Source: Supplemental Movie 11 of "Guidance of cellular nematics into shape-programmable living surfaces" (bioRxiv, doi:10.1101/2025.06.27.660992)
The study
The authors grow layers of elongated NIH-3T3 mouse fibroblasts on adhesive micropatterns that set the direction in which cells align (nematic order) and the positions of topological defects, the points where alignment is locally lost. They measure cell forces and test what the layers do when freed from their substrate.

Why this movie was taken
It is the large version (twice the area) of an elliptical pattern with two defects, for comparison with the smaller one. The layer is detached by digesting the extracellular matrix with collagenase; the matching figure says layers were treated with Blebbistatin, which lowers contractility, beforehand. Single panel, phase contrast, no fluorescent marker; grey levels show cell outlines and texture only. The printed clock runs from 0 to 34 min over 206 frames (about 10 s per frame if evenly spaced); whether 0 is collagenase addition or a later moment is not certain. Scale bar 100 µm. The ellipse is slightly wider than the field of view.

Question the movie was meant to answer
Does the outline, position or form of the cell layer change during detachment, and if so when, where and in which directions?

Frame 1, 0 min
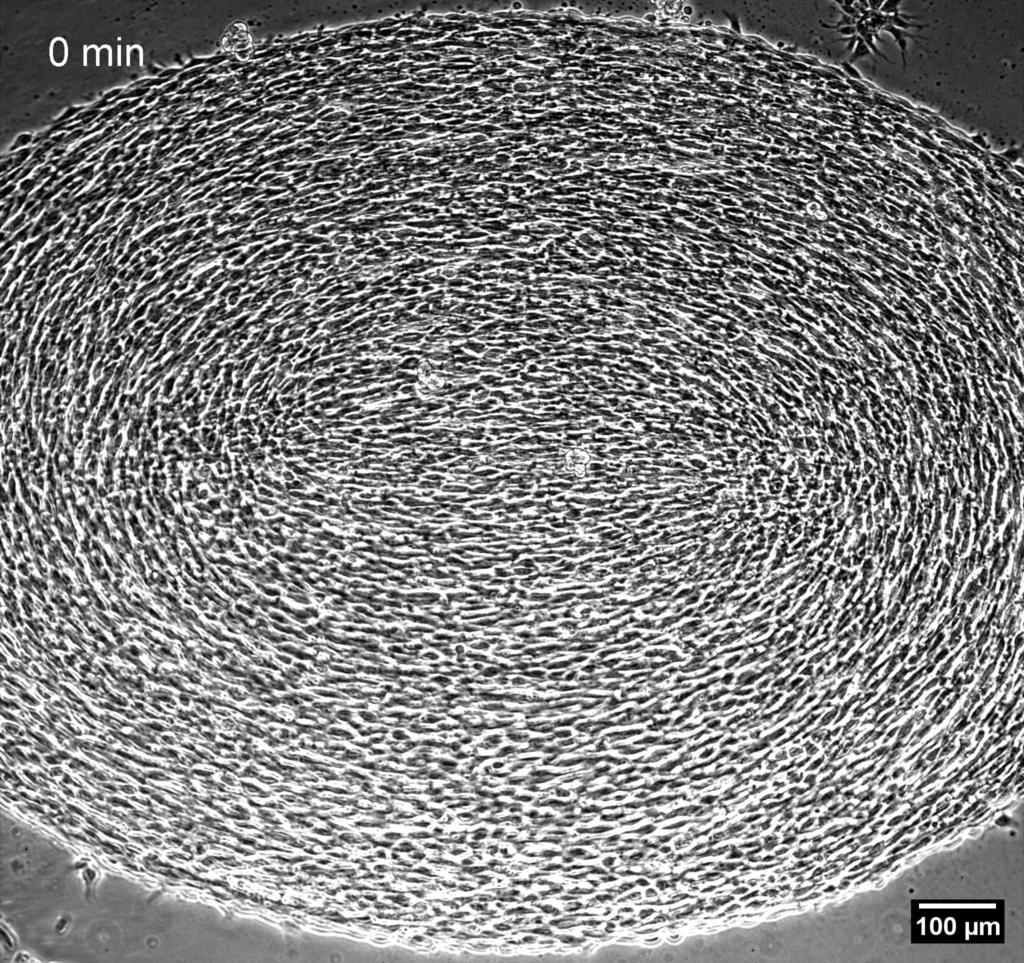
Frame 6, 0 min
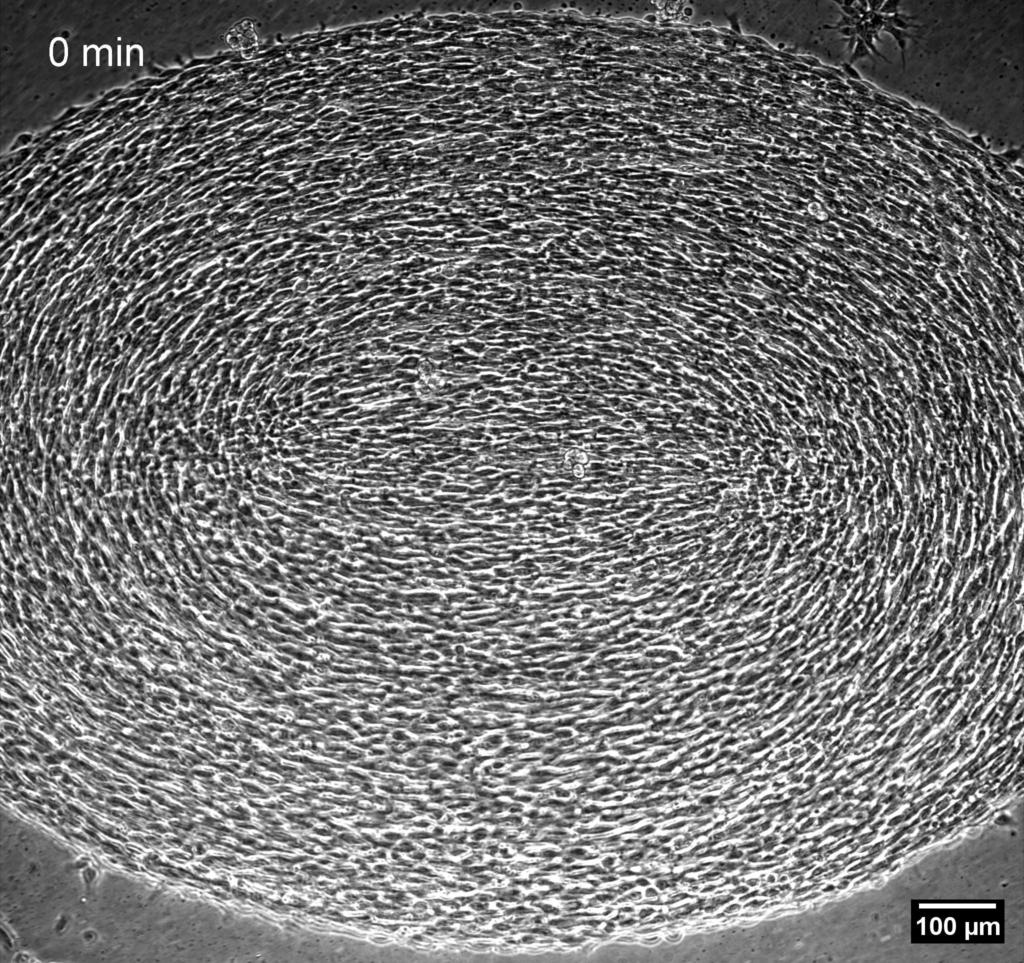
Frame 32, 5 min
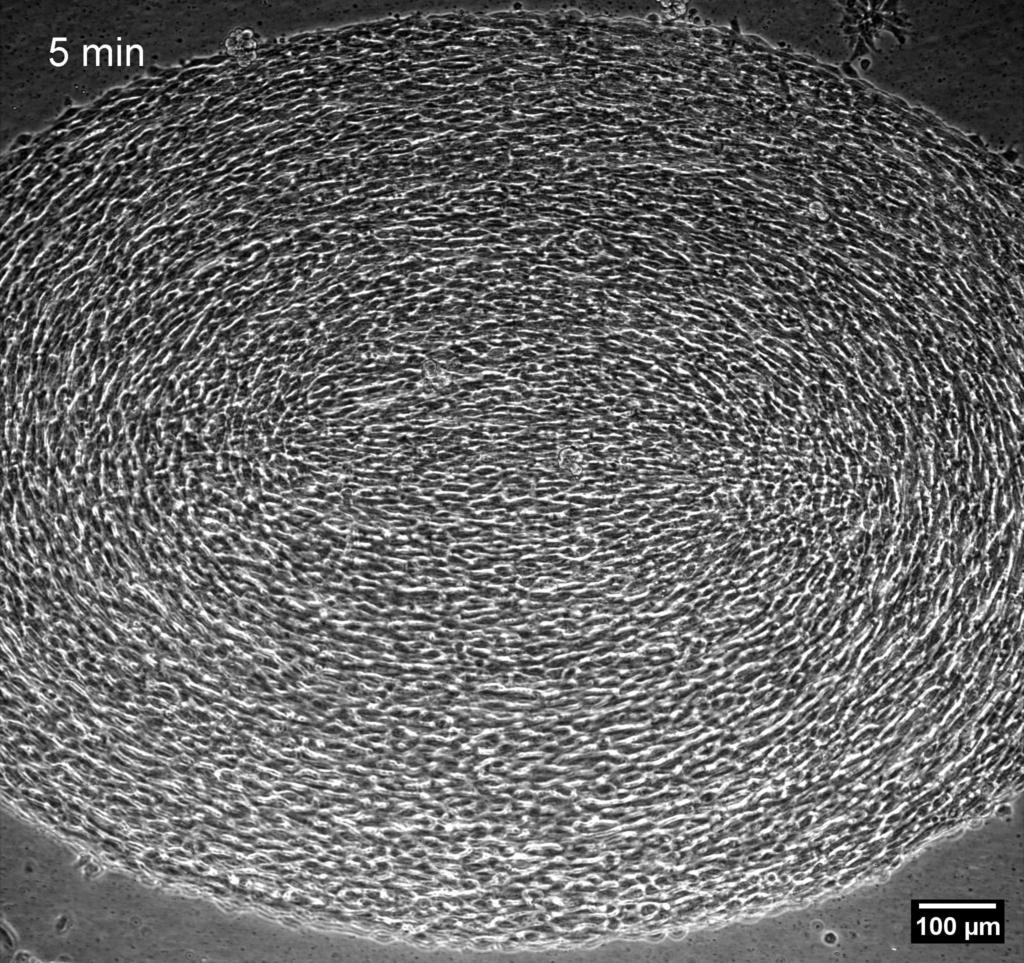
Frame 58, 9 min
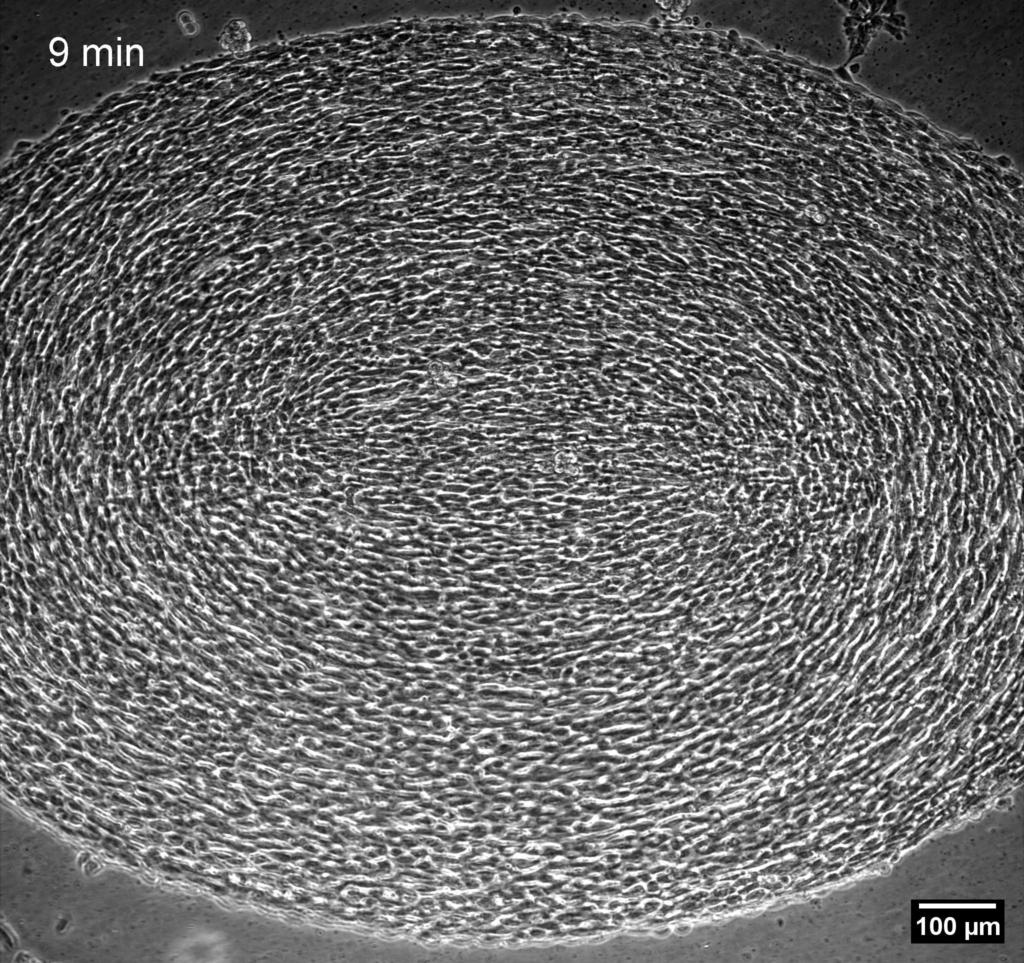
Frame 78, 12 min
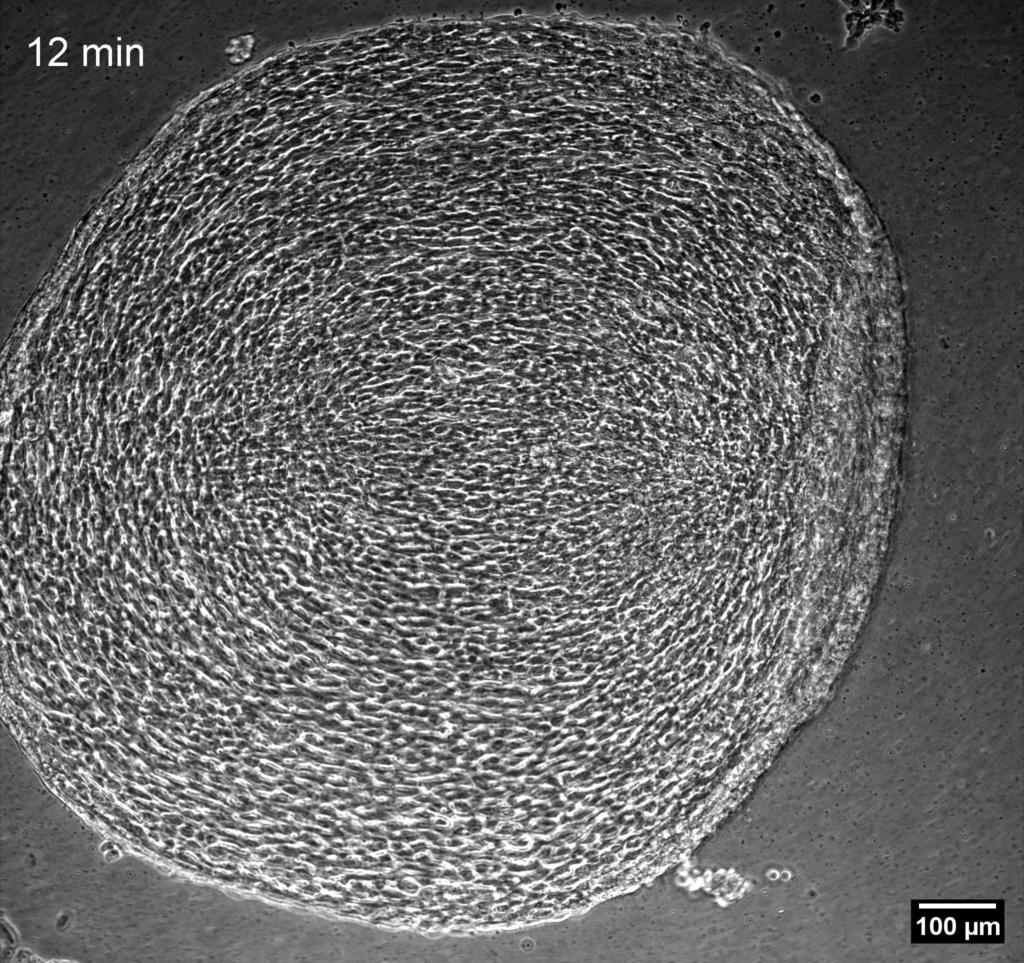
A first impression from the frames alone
The defect regions first move apart, then reverse and converge, before any edge releases. Frames: tissue at both defects slides outward by 5-8 µm in about 1.5 min, stops, reverses near 2 min and converges by 16-24 µm by 9 min. The centre and flanks stay nearly still. Established: the inward direction is the contractile direction at a +1/2 defect. Blebbistatin can be inactivated by blue light. Inference: the sequence could be relaxation as myosin pull falls, followed by a shift in the force balance as matrix is cut. Alternatively, transmitted light may have restored some myosin activity. A reversal of defect-centred flow within one sheet would be a sensitive reporter of the balance between active stress and anchorage. The illumination change in the first frames and a possible medium addition are real confounds.

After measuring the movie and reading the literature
Patterned cell sheet stretches before it contracts
In one fibroblast sheet, just as particles appeared in the medium, the two defect regions slid apart by about 14 µm in under two minutes, then turned round and drew together for some eight minutes before the sheet was seen to come off.

What caused the movement is untested: no movie opened shows Blebbistatin, collagenase and plain HBSS added separately to such a sheet. What moved is clear, in one sheet and both of its defects.

The sheet is a fibroblast layer on an ellipse with a +1/2 defect near each end. Cells there normally pull the soft substrate toward the centre. After correcting stage jitter with two fixed marks, the defects are still in frames 1-2, begin to separate at frame 3, reach +14.2 µm at frame 11, and pass back through their starting distance near frame 23. By frame 58 they are 36.6 µm closer than at the start. Direct matching confirms the outward step in 18 of 18 windows at the defects, with 1.2 µm or less in 19 of 19 elsewhere. The reversal is equally clear to frame 28; the late right-hand value depends on chained tracking. Magnification does not explain the field. The tips are out of view and side tissue creeps inward by 6-10 µm, so 'before any edge releases' cannot be shown.

Particles and streaks appear in the medium at frames 2-3, so a solution was probably added then, and release at 11-12 minutes fits collagenase timing. The simplest account joins two effects that the paper reports separately. When tension falls, cells and substrate recoil against the former traction. When adhesion is lost, residual contractility pulls defects inward.

Several measurements do not fit well. The outward pulse is 4-8 times faster than in the Blebbistatin movie and lasts 1.7 rather than about 10 minutes. The inward rate is nearly constant. The figure says Blebbistatin was given beforehand. A brief effect of the added solution, or hidden peeling at the tips, remains possible.

Repeats are thin. The full sequence appears in 0 of 5 other movies. S15 shows a small outward midline step before retraction, of uncertain timing and with its tips already moving inward; S4 shows slow outward drift, then contraction without the long inward phase; S3 never reverses; S9 begins inward. Light-restored myosin is unlikely, since the inhibitor used is photostable.

Figure 5B starts this sheet's clock at retraction, leaving out the reversal. The nearest outside study opened describes contraction after peeling only, and searches found no report of the reversal. This is a well-measured single case of known mechanics, with unexplained speed.

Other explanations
1. The collagenase/HBSS addition itself (temperature, ions, dilution) briefly lowers contractility, which then recovers. For: onset with the particles, faster than Blebbistatin in S3 and Fig S3, near-constant inward rate. Against: convergence goes well past the starting point, so recovery alone is not enough. No plain-HBSS control. About 30% for the outward phase.
2. Tips peeling out of view drive the inward phase. For: side tissue moves 6-10 µm inward by frame 58, more by 64. Against: inward motion is larger at the defects than at the sides. Not excluded; about 20% as main cause.
3. Blebbistatin inactivated by light. Against: Methods name para-nitroblebbistatin, photostable (PMC4886532). S3 does not reverse, light dose unknown. About 3%.
4. Stage drift, focus, meniscus or magnification. Against: fixed marks, still centre and flanks, non-uniform field. About 3%.
5. Fluid drag from pipetting. Against: mirror-symmetric displacement; drag would push one way. About 3%.

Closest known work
Nearest: the source preprint 10.1101/2025.06.27.660992 (opened). Same: outward motion after Blebbistatin, inward motion after detachment. Left as new: both in one sheet within minutes, the faster outward pulse, and convergence before visible release.
PMC13274700, Actuation of Cell Layers in Three Dimensions (opened in passages): patterned fibroblast sheets contract along alignment after peeling, and inhibitors do not block it; stiff substrate; no outward phase in passages read.
PMC4886532 (opened in passages): para-nitroblebbistatin is photostable; bears only on the light rival.
PMC10019763 and PMC8478414 (openings only): contractile defects and confined fibroblasts; no detachment reversal seen.

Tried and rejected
Two other drift marks rejected (a star-shaped cell whose match hit the search limit; an edge blob that failed to match). Uniform magnification rejected. Central-band strain along the axis: +1.4% at frame 10, -4.7% at frame 58. S3 is a positive case for the PIV: motion seen, always the same direction. My first report called S9 and S15 untestable; rechecking showed a small outward midline step in S15 and inward motion in S9. S15 drift marks differ from each other by 2-3 px, so its size is rough. Direct right-defect matching to frame 58 failed. S21 repeats each frame three times. Seven searches: six on the phenomenon found no reversal, one on the inhibitor.

